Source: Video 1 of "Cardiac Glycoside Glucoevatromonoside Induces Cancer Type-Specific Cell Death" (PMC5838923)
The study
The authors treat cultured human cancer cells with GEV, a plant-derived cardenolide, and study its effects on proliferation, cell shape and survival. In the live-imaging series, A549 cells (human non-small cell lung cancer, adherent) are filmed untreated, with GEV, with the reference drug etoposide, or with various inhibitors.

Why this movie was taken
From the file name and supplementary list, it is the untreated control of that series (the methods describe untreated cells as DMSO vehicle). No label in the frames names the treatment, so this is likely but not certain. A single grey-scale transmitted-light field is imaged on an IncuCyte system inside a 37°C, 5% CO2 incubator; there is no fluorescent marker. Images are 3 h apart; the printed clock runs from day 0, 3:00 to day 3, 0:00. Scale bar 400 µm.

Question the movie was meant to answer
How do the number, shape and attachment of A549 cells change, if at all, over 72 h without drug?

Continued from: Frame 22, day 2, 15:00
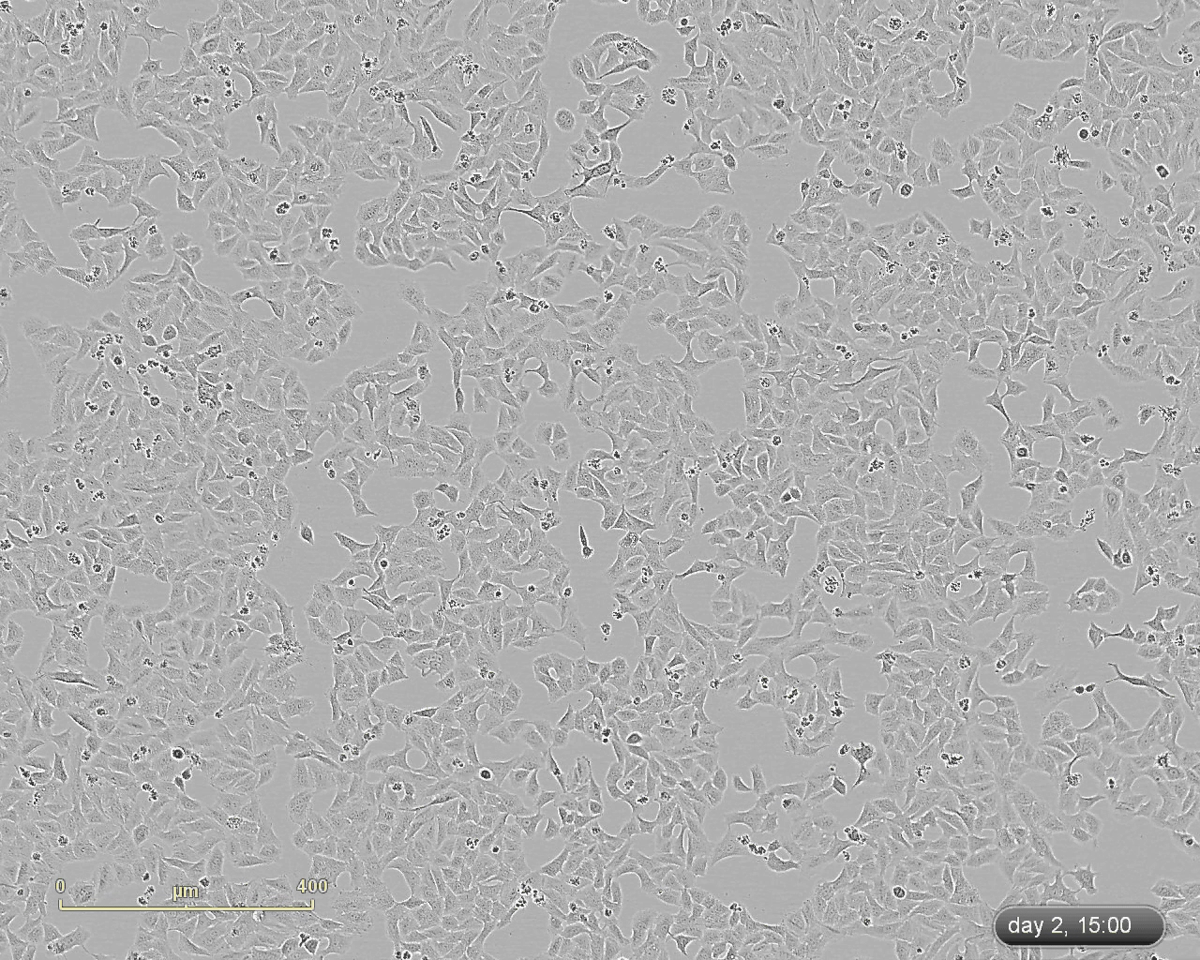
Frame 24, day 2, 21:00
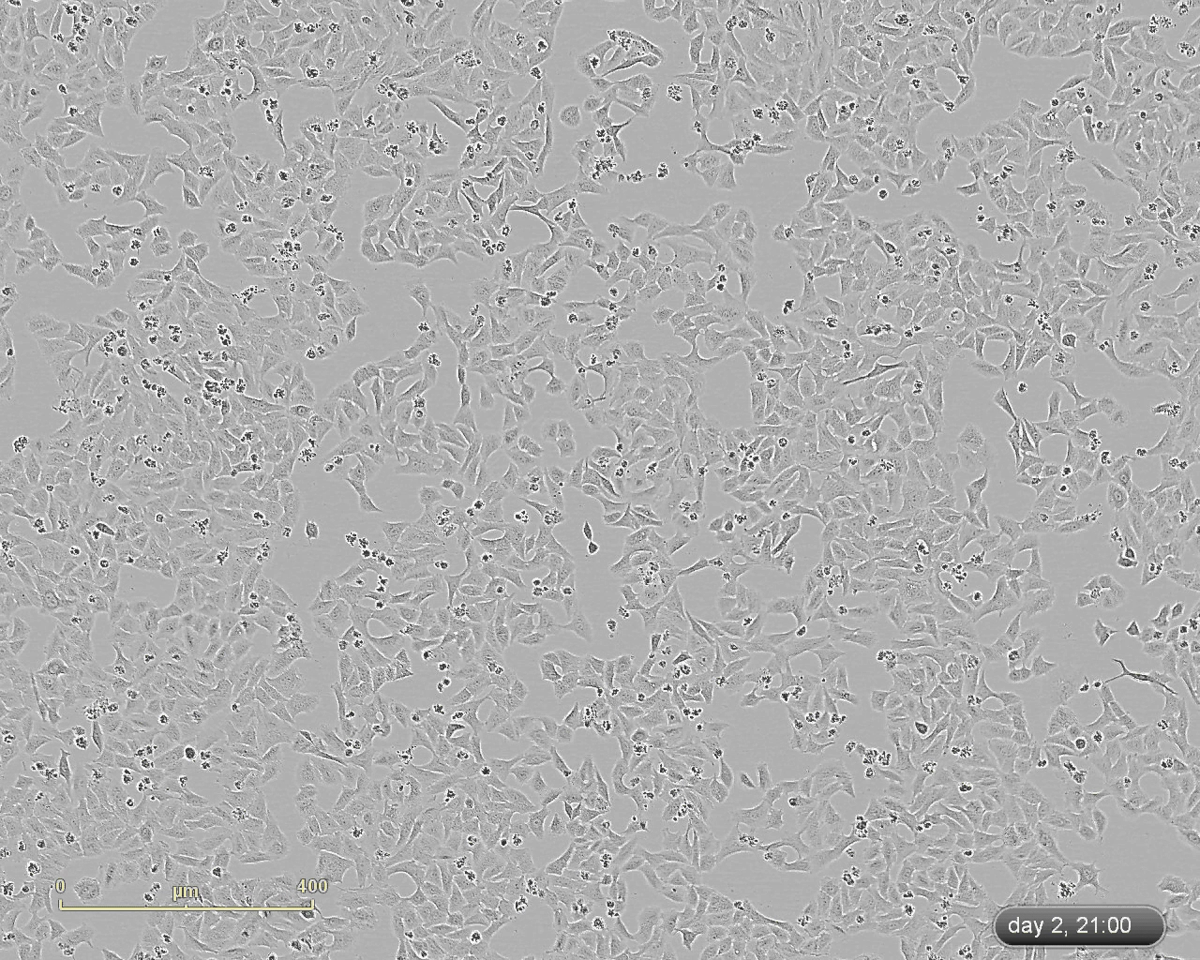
Death now shapes the A549 population more than at 15:00, as spread cells collapse and break up faster than their remnants clear. Beside a gap in the upper-left island, a tense spindle-shaped cell became clustered granules by 18:00 and stayed that way. The tailed cell, tethered for two days, has also come apart into granules and then separate clumps, so its long stalemate between contraction and adhesion has ended in death. A pointed cell on the right bank of the left channel has likewise given way to a string of granular bodies, and a ragged star-shaped cell on the lower right to separate clumps. Persistence over 3 h favours apoptotic blebbing and fragmentation over mitotic rounding, although no caspase or membrane marker confirms it.

Granular clusters have multiplied most in the dense left-hand island, perhaps through local nutrient or survival-factor shortage, but cells on sparse ground are dying too, so crowding cannot be the whole cause. Most neighbours remain flat, so adhesion has not failed generally. Some round cells may still be dividing, but channels have not closed. The central spindle is now two smooth, separate-looking bodies touching at their tips, which fits late-parting daughters of the earlier mitosis better than a collapse.

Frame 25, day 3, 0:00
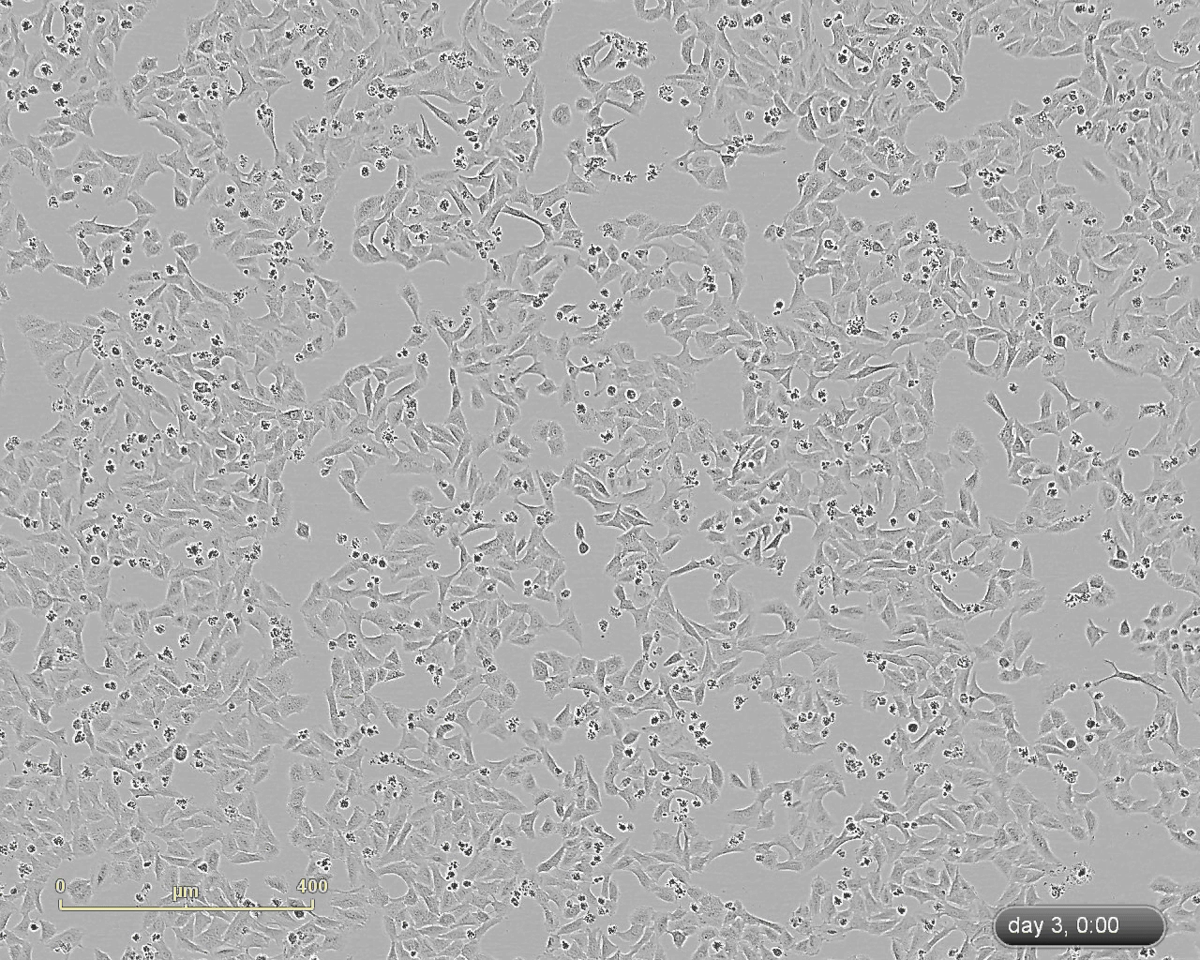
Death is still spreading through the A549 population at the end of the three days. Flat cells that bridged two upper-left islands have collapsed into compact granular bodies, opening a gap. The stretched arc of cells along the rim of a gap at the top centre has largely become granular clumps, and a star-shaped cell on the lower right has become scattered fragments. This fits actomyosin-driven blebbing, loss of adhesion and fragmentation, possibly apoptosis, though unmarked. Some new compact cells could still be mitotic.

Losses are cell by cell: many neighbours stay flat, and the central spindle pair and a nearby three-cell group remain attached. That argues against a sudden, culture-wide loss of adhesion or ion balance.

Division and respreading filled much of the early open ground, but the culture stopped short of confluence: bare substrate is back to about 10% of the field. Widespread late death is unexpected for healthy vehicle-treated A549. The GEV culture in the same study looks quite different, with cells rounding on the first day. Cultures given only zVAD or only a PARP inhibitor, by their legends, grow and then show similar late clusters. A condition common to these cultures, such as ageing medium, is therefore likelier than a swapped GEV label.

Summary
A549 cells grow as an adherent sheet. Interphase cells spread on integrin adhesions, round up to divide, and their daughters flatten beside their siblings. At day 0, 3:00 most cells were already spread in loose islands, and about a quarter of the field was bare. Through day 0 and day 1, round cells, some with probable metaphase plates, and tight pairs repeatedly gave way to flat cells, often within 3 to 6 h. The islands grew denser and wider: bare substrate fell to about 17% by day 0, 21:00, 13% by day 1, 12:00 and 9% by day 2, 3:00. Scattered cells died in parallel.

The balance then shifted. Bare substrate was lowest, about 8%, at day 2, 12:00. Granular clusters were more widespread by day 2, 15:00, multiplied by 21:00, and lay throughout the population at day 3, 0:00, when bare ground was back to about 10%. The remaining cells were still attached, but many were slimmer and separated by new gaps. Blebbing, adhesion loss and fragmentation, possibly apoptosis, would explain this, but the movie has no death marker. Deaths were staggered, so whatever drives them is not an abrupt, culture-wide collapse.

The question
The movie answers this largely. Without drug the islands thickened and cell cover rose, so cell number evidently increased, most cells stayed spread, and rounding was mostly brief and mitotic until about day 2, 3:00. From day 2, 15:00 to day 3, 0:00, many cells became compact and granular, neighbours narrowed, and gaps opened, so net growth probably stopped or reversed; individual cells were not counted. Most cells nevertheless remained attached at the end.

The untreated label is plausible. In the same study's GEV movie, cells round up across the field within the first day and bare ground grows rather than shrinks, which is not seen here. The movies labelled zVAD alone and PARP inhibitor alone, by contrast, grow for two days and show similar late granular clusters. The late death is thus probably a feature of the culture conditions, such as exhausted medium or shared vehicle, and should be subtracted when 72 h drug effects are judged. Each condition is one field, so this remains an inference.

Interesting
1. A lone disc-shaped cell in the upper central gap did divide, at least in part. It was a tight pair at day 0, 15:00, but a single disc again by 18:00, and it later showed what look like two nuclei within one outline to the end. Either cytokinesis regressed, leaving a binucleate cell, or two daughters stayed pressed together. A similar disc nearby divided at day 1, 15:00 into two daughters that stayed side by side. I am confident of the pair and the re-formed disc, not of which explanation holds. A membrane label with a nuclear marker, imaged every few minutes, would decide.

2. Open ground filled unevenly. The long channel at the left edge was bridged by day 1, 15:00 and was almost gone by day 2, 3:00, while the central, left and upper-right gaps lost only about a fifth of their bare area after day 0, 21:00. Local division, migration and cohesion may differ, or some surface may adhere poorly. The pattern is measured; the cause is a guess. Tracking of edge cells, E-cadherin blockade and fresh matrix coating would separate these.

3. Death rose late, both in islands and on sparse ground, while surviving cells slimmed. A shared change in the medium could act on cells with differing thresholds. Similar late clusters in the zVAD movie mean that caspase-driven apoptosis cannot be assumed, although the inhibitor may have lost activity by then. I am confident of the timing, not the mechanism. Medium replacement at day 2, caspase-3/7 and membrane-integrity dyes, and replicate vehicle wells would test it.

